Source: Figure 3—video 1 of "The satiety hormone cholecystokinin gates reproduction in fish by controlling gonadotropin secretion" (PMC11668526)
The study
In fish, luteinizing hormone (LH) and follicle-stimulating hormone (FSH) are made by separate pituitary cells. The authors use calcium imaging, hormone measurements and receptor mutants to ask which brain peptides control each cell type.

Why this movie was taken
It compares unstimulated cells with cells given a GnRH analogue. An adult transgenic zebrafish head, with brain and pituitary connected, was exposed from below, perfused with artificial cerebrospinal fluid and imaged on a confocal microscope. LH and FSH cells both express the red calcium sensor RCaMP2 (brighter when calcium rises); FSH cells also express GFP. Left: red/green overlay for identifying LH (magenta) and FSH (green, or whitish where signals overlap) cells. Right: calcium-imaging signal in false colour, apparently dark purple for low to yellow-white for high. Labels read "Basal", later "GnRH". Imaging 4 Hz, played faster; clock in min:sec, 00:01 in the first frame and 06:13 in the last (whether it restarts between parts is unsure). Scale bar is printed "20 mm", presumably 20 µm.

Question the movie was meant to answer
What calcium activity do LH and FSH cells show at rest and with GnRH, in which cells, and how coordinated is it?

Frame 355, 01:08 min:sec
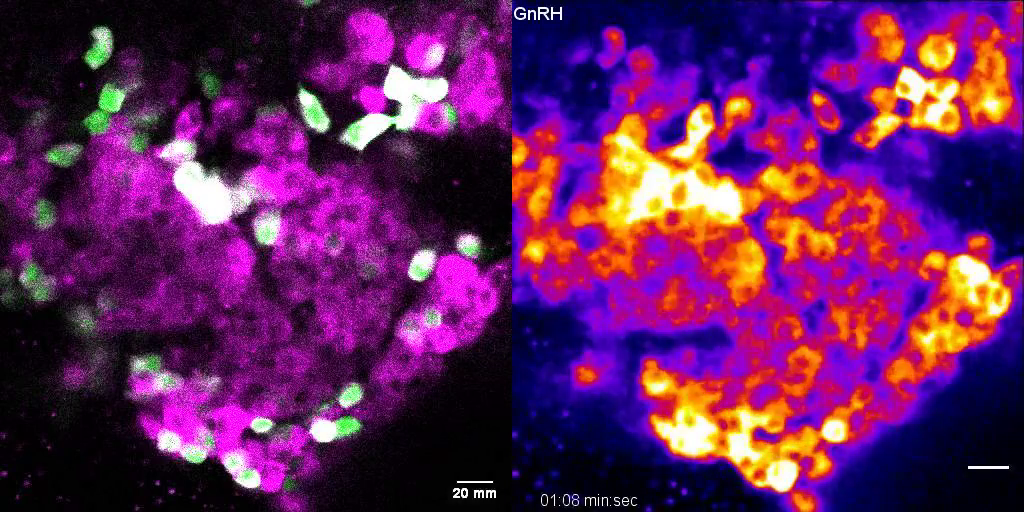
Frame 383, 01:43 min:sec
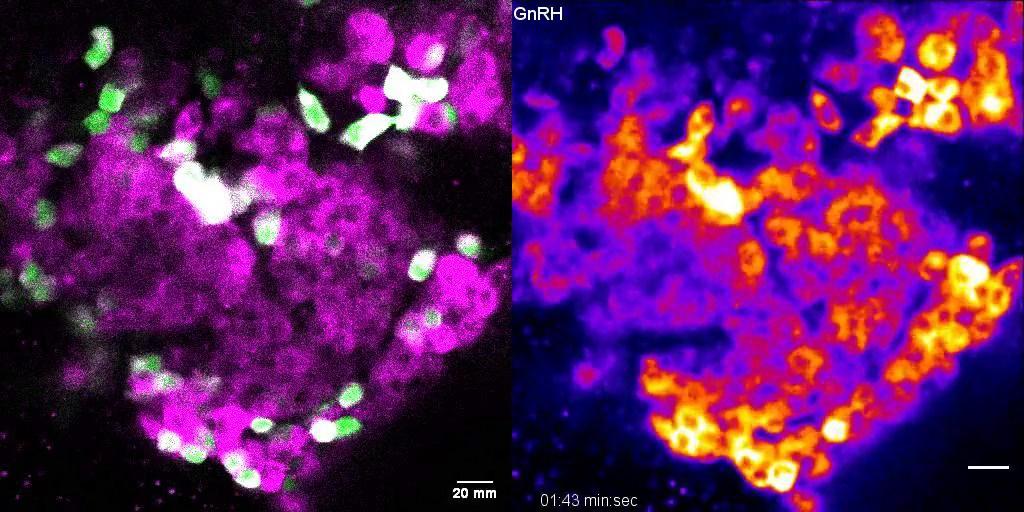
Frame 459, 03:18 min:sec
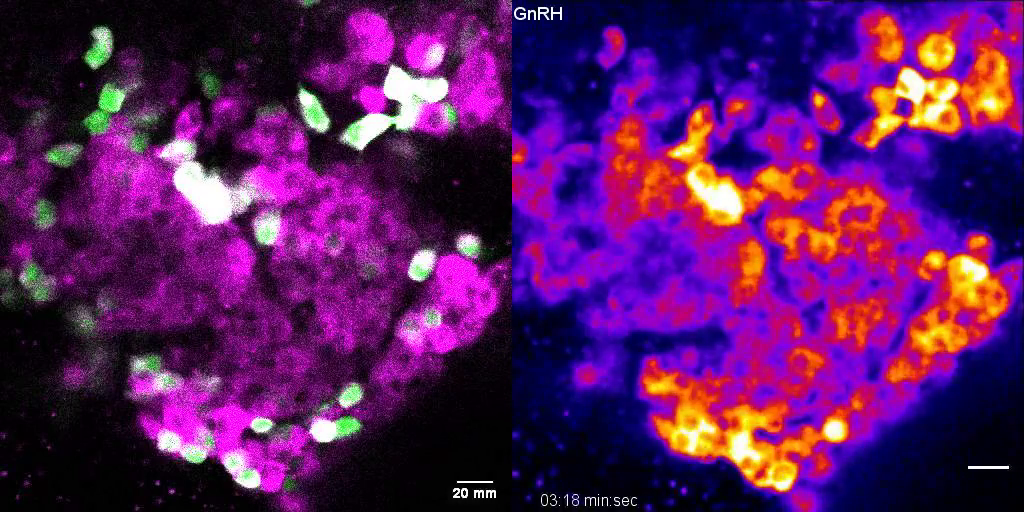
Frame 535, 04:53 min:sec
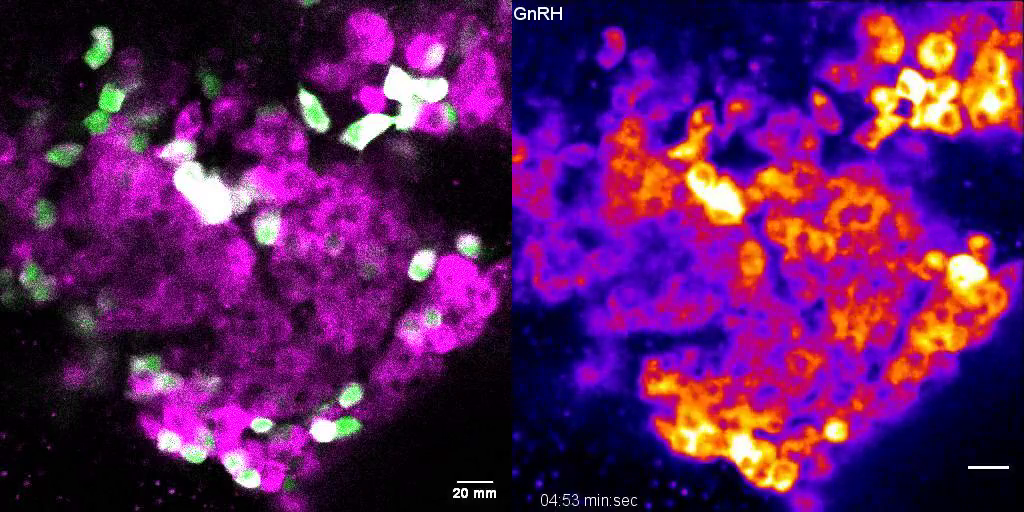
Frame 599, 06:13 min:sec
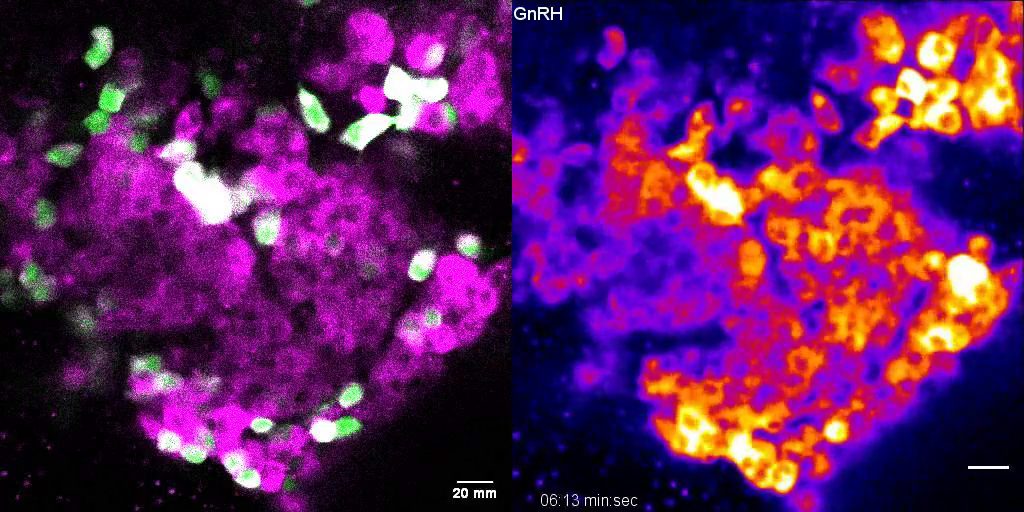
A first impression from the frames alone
Synchronous spiking stays lost even where LH calcium has returned low. Before GnRH the far half never had a long pause, but no comparable synchronous spikes are seen in any assembly after the surge, for about five minutes. Near-half and marginal cells hold a raised RCaMP2 signal, so calcium or depolarisation could block firing there. The far half is mostly low again, so a persistently raised calcium level does not easily explain its silence. Inference: GnRH may close gap junctions, hyperpolarise cells, deplete stores, or silence a shared pacemaker input. This would be a switch from rhythmic network firing to one surge followed by a quiet state.

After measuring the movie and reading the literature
After GnRH, most synchronous LH spiking stops temporarily
In one fish pituitary, most groups of LH cells that flickered together at rest stopped after a hormone-triggered calcium surge, but part of one group began flickering together again about two and a half minutes later, faster and more weakly, with little response from its former partners.

What counts against the claim comes first. There is no vehicle control, only one gland, and none of four sister movies had resting LH assemblies to lose. Nor is the loss universal: events fell by at least two thirds in 6 of 10 groups, but top right kept its event count and three small groups showed no clear fall.

At rest the far half is the steadiest assembly: 20 large events in 6.25 min, never more than 34 s apart. The near half and right margin spike in trains separated by pauses of about 50 s.

After the surge, the three largest assemblies lose nearly all such events: far 20 to 1, near 26 to 1, margin 32 to 2. Pair correlation falls from about 0.45 to 0.11 or below. Resting far events inserted into the post-surge trace are always found, and usually at 0.4 of their size. Small near-half events could be missed. Saturation and drift do not explain the loss.

Silence is not lasting everywhere. From about frame 480, clock 3:45, a compact core of 67 of 346 far blocks fires together again, at 7.2 events/min against 3.8 at rest. Its synchrony survives a held-out test (0.82-0.87). Its events are smaller: even the four largest rise by 7-10, against 10-17 in matched resting events. Distant far cells, which followed the core at rest (r=0.92), now do so little (0.02; held-out 0.06-0.21). Two of those four events still coincide with a slight distant rise at about the chance limit, so spread is reduced, not proven absent.

The better description is temporary silence in most groups followed by patchy, weaker recovery. The reader's point that persistently high calcium poorly explains the silent far half holds: its level is near rest. A refractory state with reduced recruitment fits, but this is inference; calcium cannot separate weaker coupling from weaker excitability or simply smaller core events.

GnRH is the likely but unproven cause. Three groups spike in the GnRH part until just before the surge, yet the far half is already silent for about 40 s before its own upstroke, longer than any resting interval.

The paper reports the assemblies and the surge. Its plots turn smooth after GnRH, and its session-wide correlations rise with GnRH in all 10 fish, with no post-surge analysis. The nearest paper opened describes a smooth plateau after GnRH spikes. This is a new case of a known kind; the partial return was not found in a limited search.

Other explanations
1. Spontaneous pause: near half and margin paused about 50 s and top right much longer at rest, so they are weak evidence. The far half never paused over 34 s at rest; about 0.1 for the far half.
2. Handling, flow or focal change between sessions (6-px shift, unknown gap; far half silent from first GnRH frame). Against: near, margin and top right spike at frames 304-314 and the far core returns. No vehicle; about 0.25.
3. Display or sensor ceiling: against, post levels 84-146 on a scale reaching >230, and inserted resting events are recovered. Sensor nonlinearity could hide small events in near-half cells.
4. Raised calcium blocks firing: plausible for near half and margin; poor for the far half, near its resting level.
5. Gap-junction closure: weaker core-to-distant following fits, but so do smaller core events or less excitable neighbours. The synchronous core contradicts complete gland-wide closure. Undecided.
6. Selection bias in choosing the core: held-out halves still correlate 0.82-0.87, so synchrony is not a selection effect; the size of the loss of spread partly is (held-out r 0.06-0.21).
7. Motion: core signal correlates 0.15 and 0.02 with edge-motion groups; unlikely.

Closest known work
Nearest opened: PMC3786263 (passages; review). GnRH oscillations diminish to a plateau without oscillation, probably by store depletion; high dose gives spike-plateau; goldfish responses non-oscillatory. Same: surge then smooth plateau. Different: concerns GnRH-evoked oscillations, mostly single mammalian cells. What is left as new: resting multicellular synchrony lost in 6 of 10 groups and returning in part of one, in one gland.
PMC5465261 (passages opened; review): spontaneous firing, GnRH-induced transient hyperpolarisation then bursting, SK channels. Same: plausible transient silencing. Different: single cells, not minutes-long network loss.
PMC11668526 (source, opened): same data; effect implicit in plots only.
PMC5595155, PMC7842944: search result only, not opened.
Golan et al. 2016 (LH gap-junction coupling, cited by source): not found in search, not read, so prior report there is not excluded.

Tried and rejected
Splice, drift, display ceiling and insensitivity as full explanations. Groups 8 and 10 rejected as assemblies: opposite step changes, consistent with small image shifts. Complete gland-wide uncoupling rejected as sole cause. My earlier statements that loss was present in all main assemblies and that four post events reached resting size are withdrawn after a check. Sister movies give no test. A check returned no output and was rerun. A core defined only in the quiet period 385-430 had 22 blocks, 11 overlapping the final core; the decaying surge may contribute, so it is not used.

